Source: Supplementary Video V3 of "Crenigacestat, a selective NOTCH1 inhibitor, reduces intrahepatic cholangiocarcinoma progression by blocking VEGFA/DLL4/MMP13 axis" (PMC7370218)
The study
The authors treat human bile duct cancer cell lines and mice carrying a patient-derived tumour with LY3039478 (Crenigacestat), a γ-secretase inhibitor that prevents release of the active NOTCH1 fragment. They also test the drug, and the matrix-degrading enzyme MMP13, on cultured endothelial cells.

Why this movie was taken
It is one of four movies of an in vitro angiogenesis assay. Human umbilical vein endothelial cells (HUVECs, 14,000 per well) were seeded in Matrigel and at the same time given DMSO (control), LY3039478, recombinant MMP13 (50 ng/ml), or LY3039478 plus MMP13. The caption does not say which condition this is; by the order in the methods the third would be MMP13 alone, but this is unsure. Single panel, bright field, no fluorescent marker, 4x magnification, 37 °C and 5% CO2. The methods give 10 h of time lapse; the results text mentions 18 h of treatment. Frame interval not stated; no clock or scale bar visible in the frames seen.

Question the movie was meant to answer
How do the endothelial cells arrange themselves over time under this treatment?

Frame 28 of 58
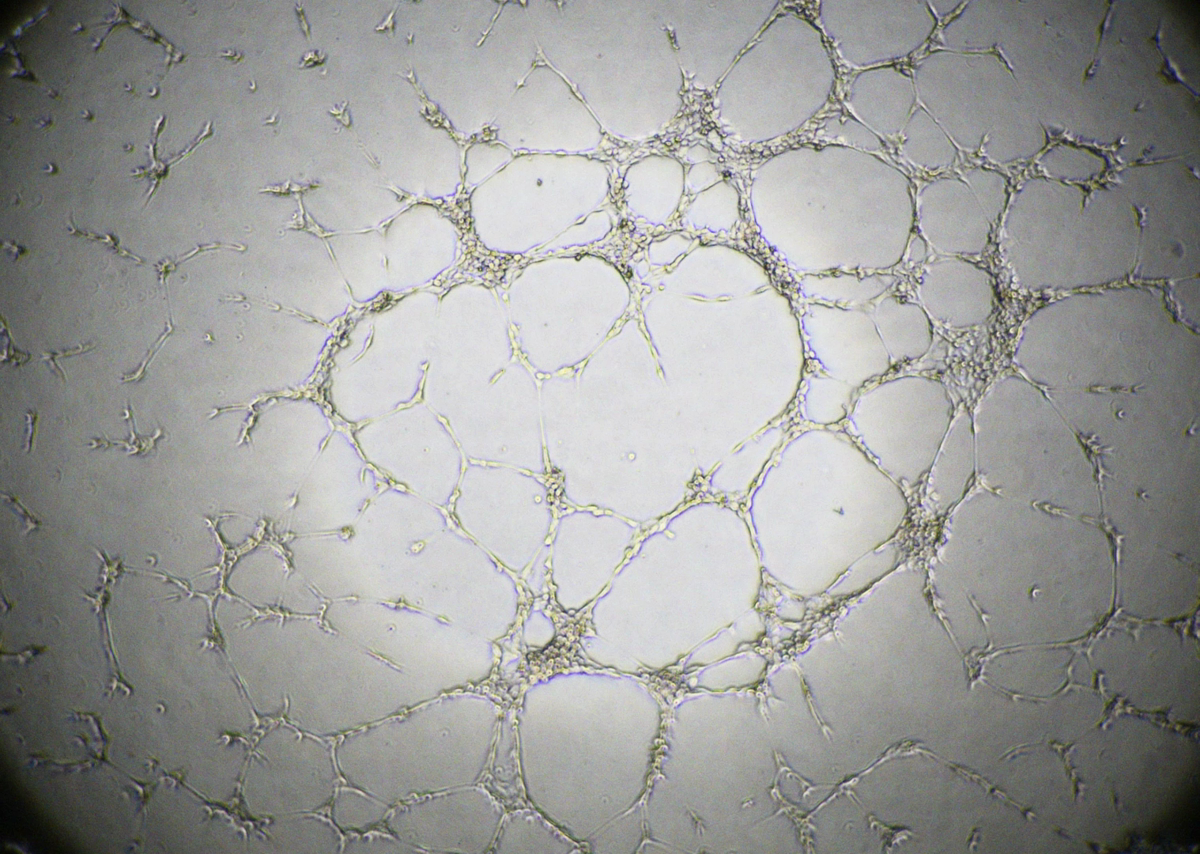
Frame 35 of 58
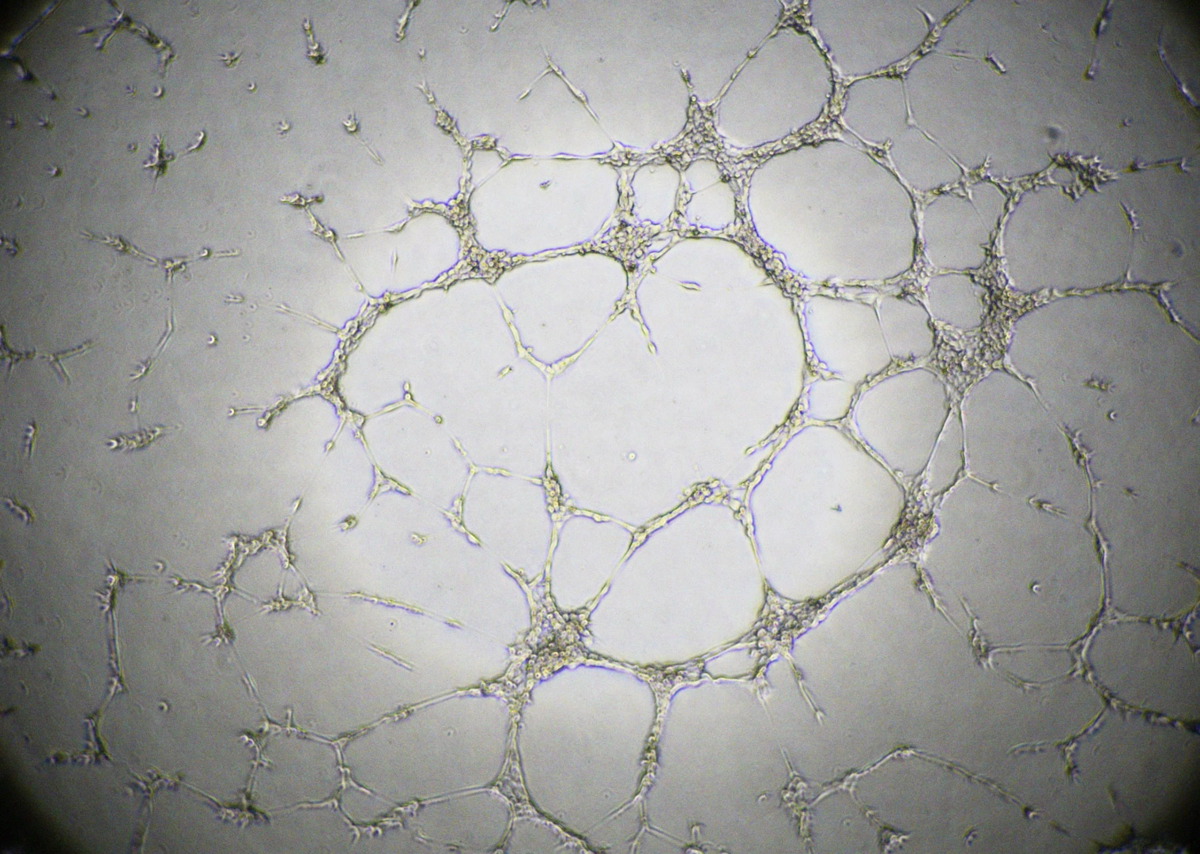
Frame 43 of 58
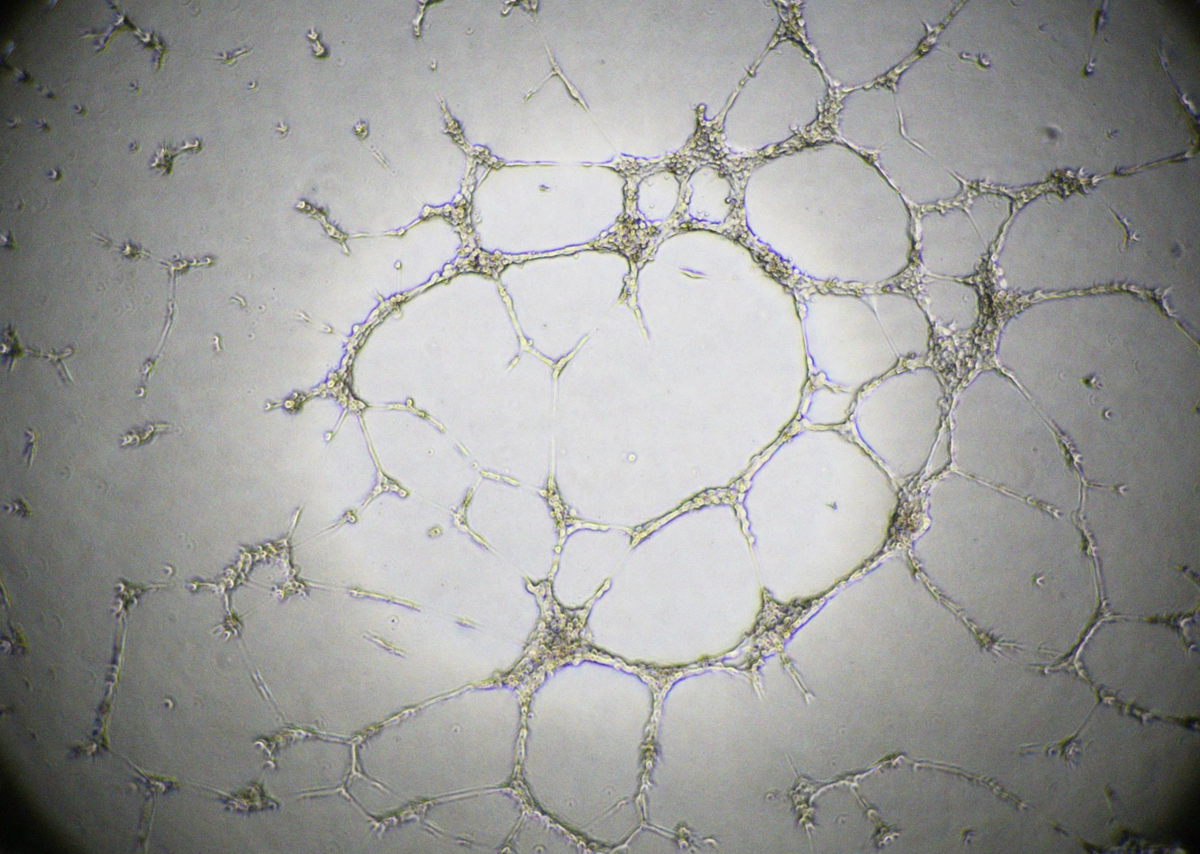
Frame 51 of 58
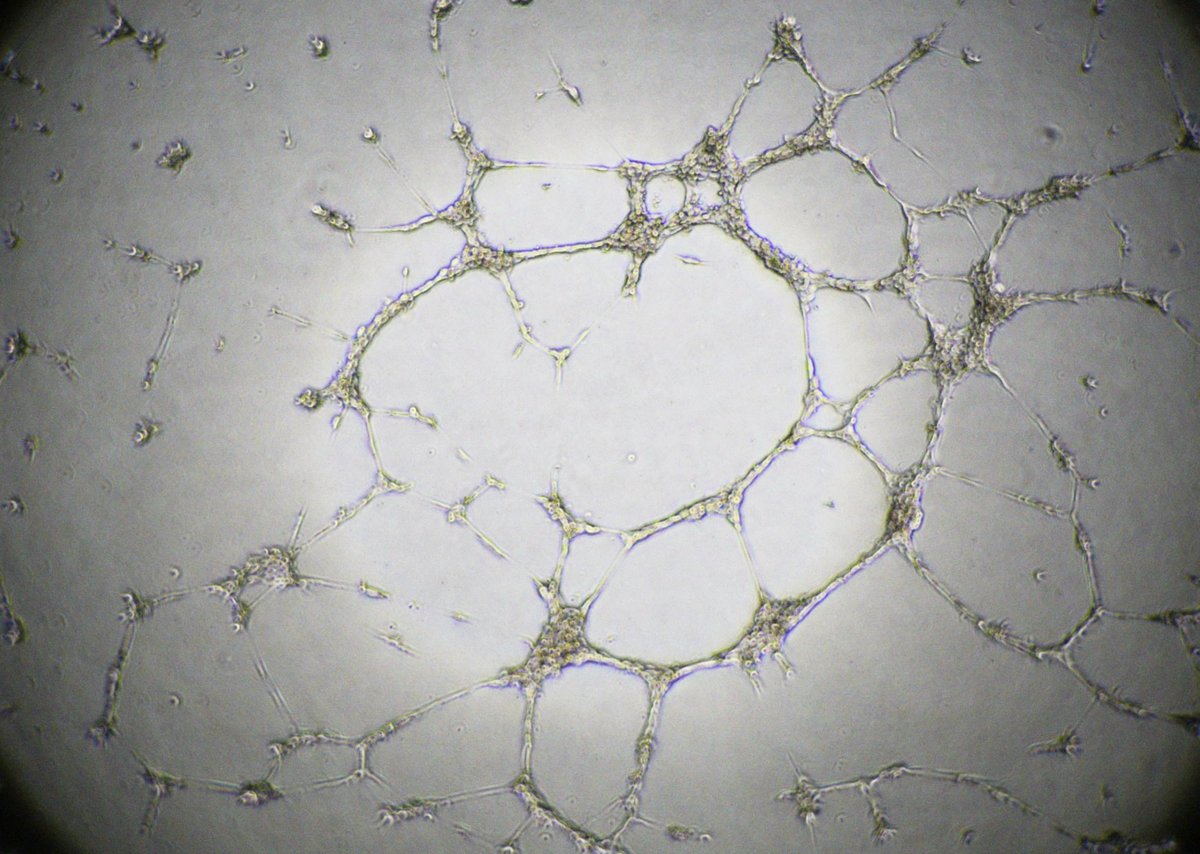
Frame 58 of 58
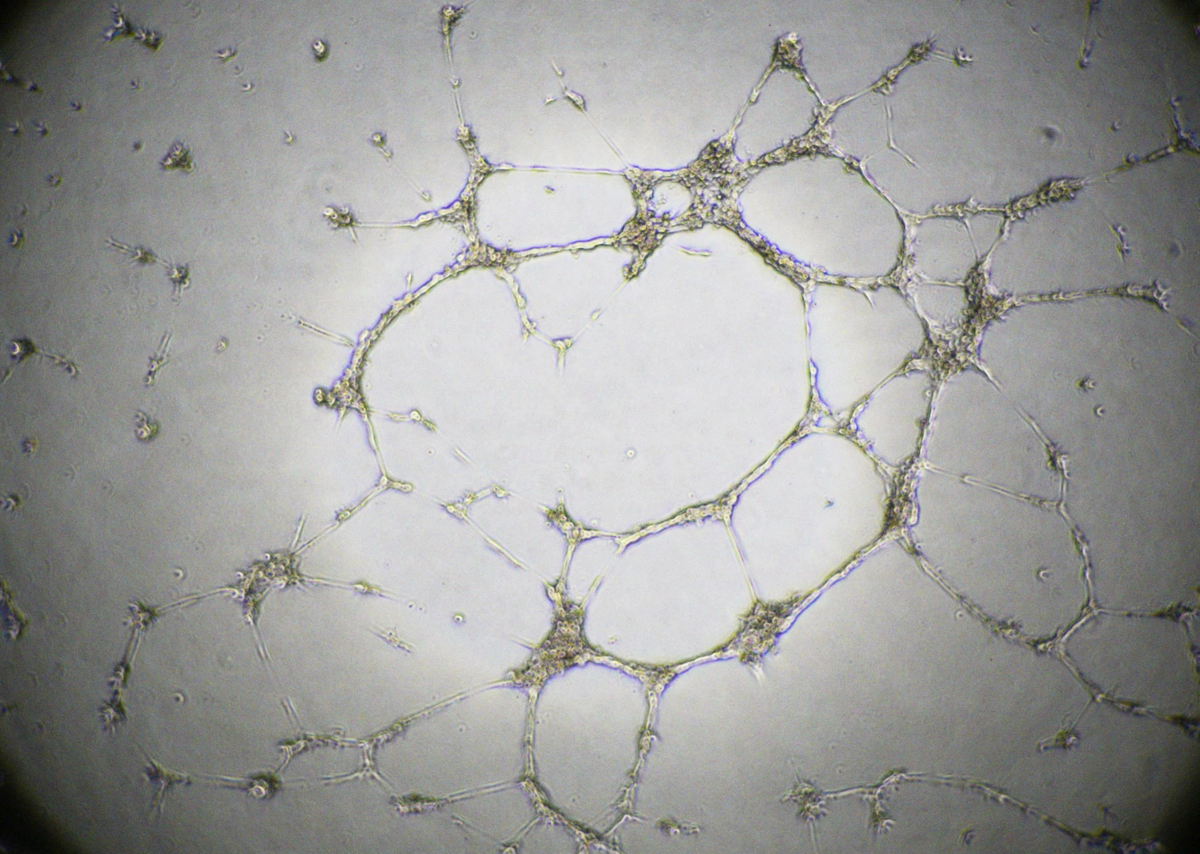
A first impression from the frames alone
Endothelial cells bridge a wide cell-free gap late, after their protrusions already point at each other. Seen: from about frames 25-35 a spike above the lower cluster points up at the apex of the chain hanging from the upper belt, with mostly bare gel between them. As the chain's right limb thins, a faint, straight vertical thread spans this gap (clearest about frames 40-49), and it parts by about frame 51-53. Known: endothelial cells on compliant matrix can sense neighbours through strain and fibre alignment. Inference: the two groups may have found each other along a line of strained gel before touching, at a stage when most thin links were being lost. The earlier notes record that this strand broke, but not how it formed or the pointing beforehand.

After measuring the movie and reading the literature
The "late bridge" is an old strand stretching
The thread that seemed to cross an empty gap late in the film is what remains of a cell strand that had joined the two groups almost from the start and lengthened and thinned until it parted.

The tests that the first reader's explanation needs (gel strain, and pointing against chance over all gaps) could not be run or were not run. The one that could, a search for an older thread, came out against it.

The first reader saw two groups of endothelial cells point at each other across bare gel and then join late by a faint thread. The thread is real, but at this site (one strand) the history is the other way round. Cells line up and join at frames 3-5 and the strand can be followed by eye in each frame from 5 to 29. Its ends then move apart: about 42 px at frame 20, 65 at frame 32, 119 at frame 48. Central contrast falls from 6.6 (frames 26-29) to 2.2-3.0 (34-45) and 0.55 (52-58), against a null of 0.5, SD 1.2. Parting is plain by frames 46-48, and a beaded stump shortens. There is no jump. The facing tips need no sensing: they are halves of one strand.

One set of measurements goes against an unbroken strand. The faintest part is undetectable at frames 34-37 (-0.4) and slightly stronger at 38-41 (1.0) and 42-45 (1.6), still within the null range (also). A brief break and re-touching is possible, but between former partners. Tension as the cause, and whether the last line is membrane or gel, are untested.

Elsewhere, at chosen sites, old strands thin and part in V4 and in the V1 control, so this is not special to MMP13. Loss is not universal: a V2 spur whose link faded is joined again, and a faded V4 thread shortens into a junction.

Closer viewing of V1 also found one event of the kind the first reader imagined. An islet with no visible link in frames 1-9 turns toward a cluster, both put out tips along one line by frame 11 with nothing detectable mid-gap, and they join at about frame 18. It is one event in the control, with chance and strain untested, so it is only a lead.

The source paper reports whole-network effects; Fig. 6d shows end stills and tube area, and identifies this well as MMP13 alone. The nearest opened paper, PMC4133044, describes bridging over stretch lines in a model and in bovine cells, and says such restructuring was not seen in umbilical vein cultures. Slow growth of lacunae is known. The finding should be dropped as stated.

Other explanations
1. Two never-joined groups sense each other through strained gel and bridge late, at this site (first reader). For: a straight line and facing tips. Against: they were joined from frames 3-5. Under 2% here. The required gel-strain test cannot be run (no beads or matrix label), and pointing against chance over all gaps was not run. An event of this outward form does occur once in V1 (see novel_case), so it is not ruled out for the assay.
2. The strand broke at about frames 30-37 and its halves re-touched at about 38-45. For: faintest bin -0.4, then 1.0 and 1.6. Against: the change is about two null SDs, chosen as a minimum, and the bin stays in the null range. About 20-25%, as a detail.
3. The late line is a gel fold or fibre left by the strand, not cell membrane. For: cell bodies have left it. Against: the lower half shortens with a bead after parting. About 10%; needs a membrane or laminin label.
4. Display or compression artefact. Against: outer parts of the thread are far above null and steady over many frames. Under 1%.

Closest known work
PMC4133044 (opened), nearest: a mechanical cell-matrix model plus bovine aortic endothelial cells on 2.5 kPa gels. Stretch lines bridge a lacuna and connections form over "strain bridges" while others break; it says such restructuring was seen in bovine but not in umbilical vein cultures. Same: the first reader's idea. Differs: at the stated site no new bridge forms, an old strand is lost. Left as new: nothing from this site; at most one HUVEC joining event in the V1 control.
PMC2528254 (opened): networks slowly reorganise with growing lacunae; in the model small lacunae vanish. Differs: mostly simulation; no strand stretching in the passages read.
PMC6327038 (opened): HUVEC on Matrigel pull in and permanently reorganise matrix; aligned fibres span neighbours on synthetic matrices. Differs: no strand loss in the passages read.
PMC9600603 (abstract only): compares 2D tube assays; no match.

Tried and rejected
My first draft said that no late joining of never-joined groups was seen; closer viewing of V1 found one, so that is withdrawn. It also counted V2 as a repeat of stretch and loss; V2's spur rejoins, so it is not. The per-segment maximum is biased upward and is support only. Three-frame averages misaligned at frames 32-34 and were replaced. In frames 14-17 the straight-line fit misses a curved strand (centre 0.7, lowest bin 0) that is plain by eye. Not run: pointing against chance over all gaps and wells; a full count of strands made and lost. Not possible: gel strain, membrane label, cutting the gel.

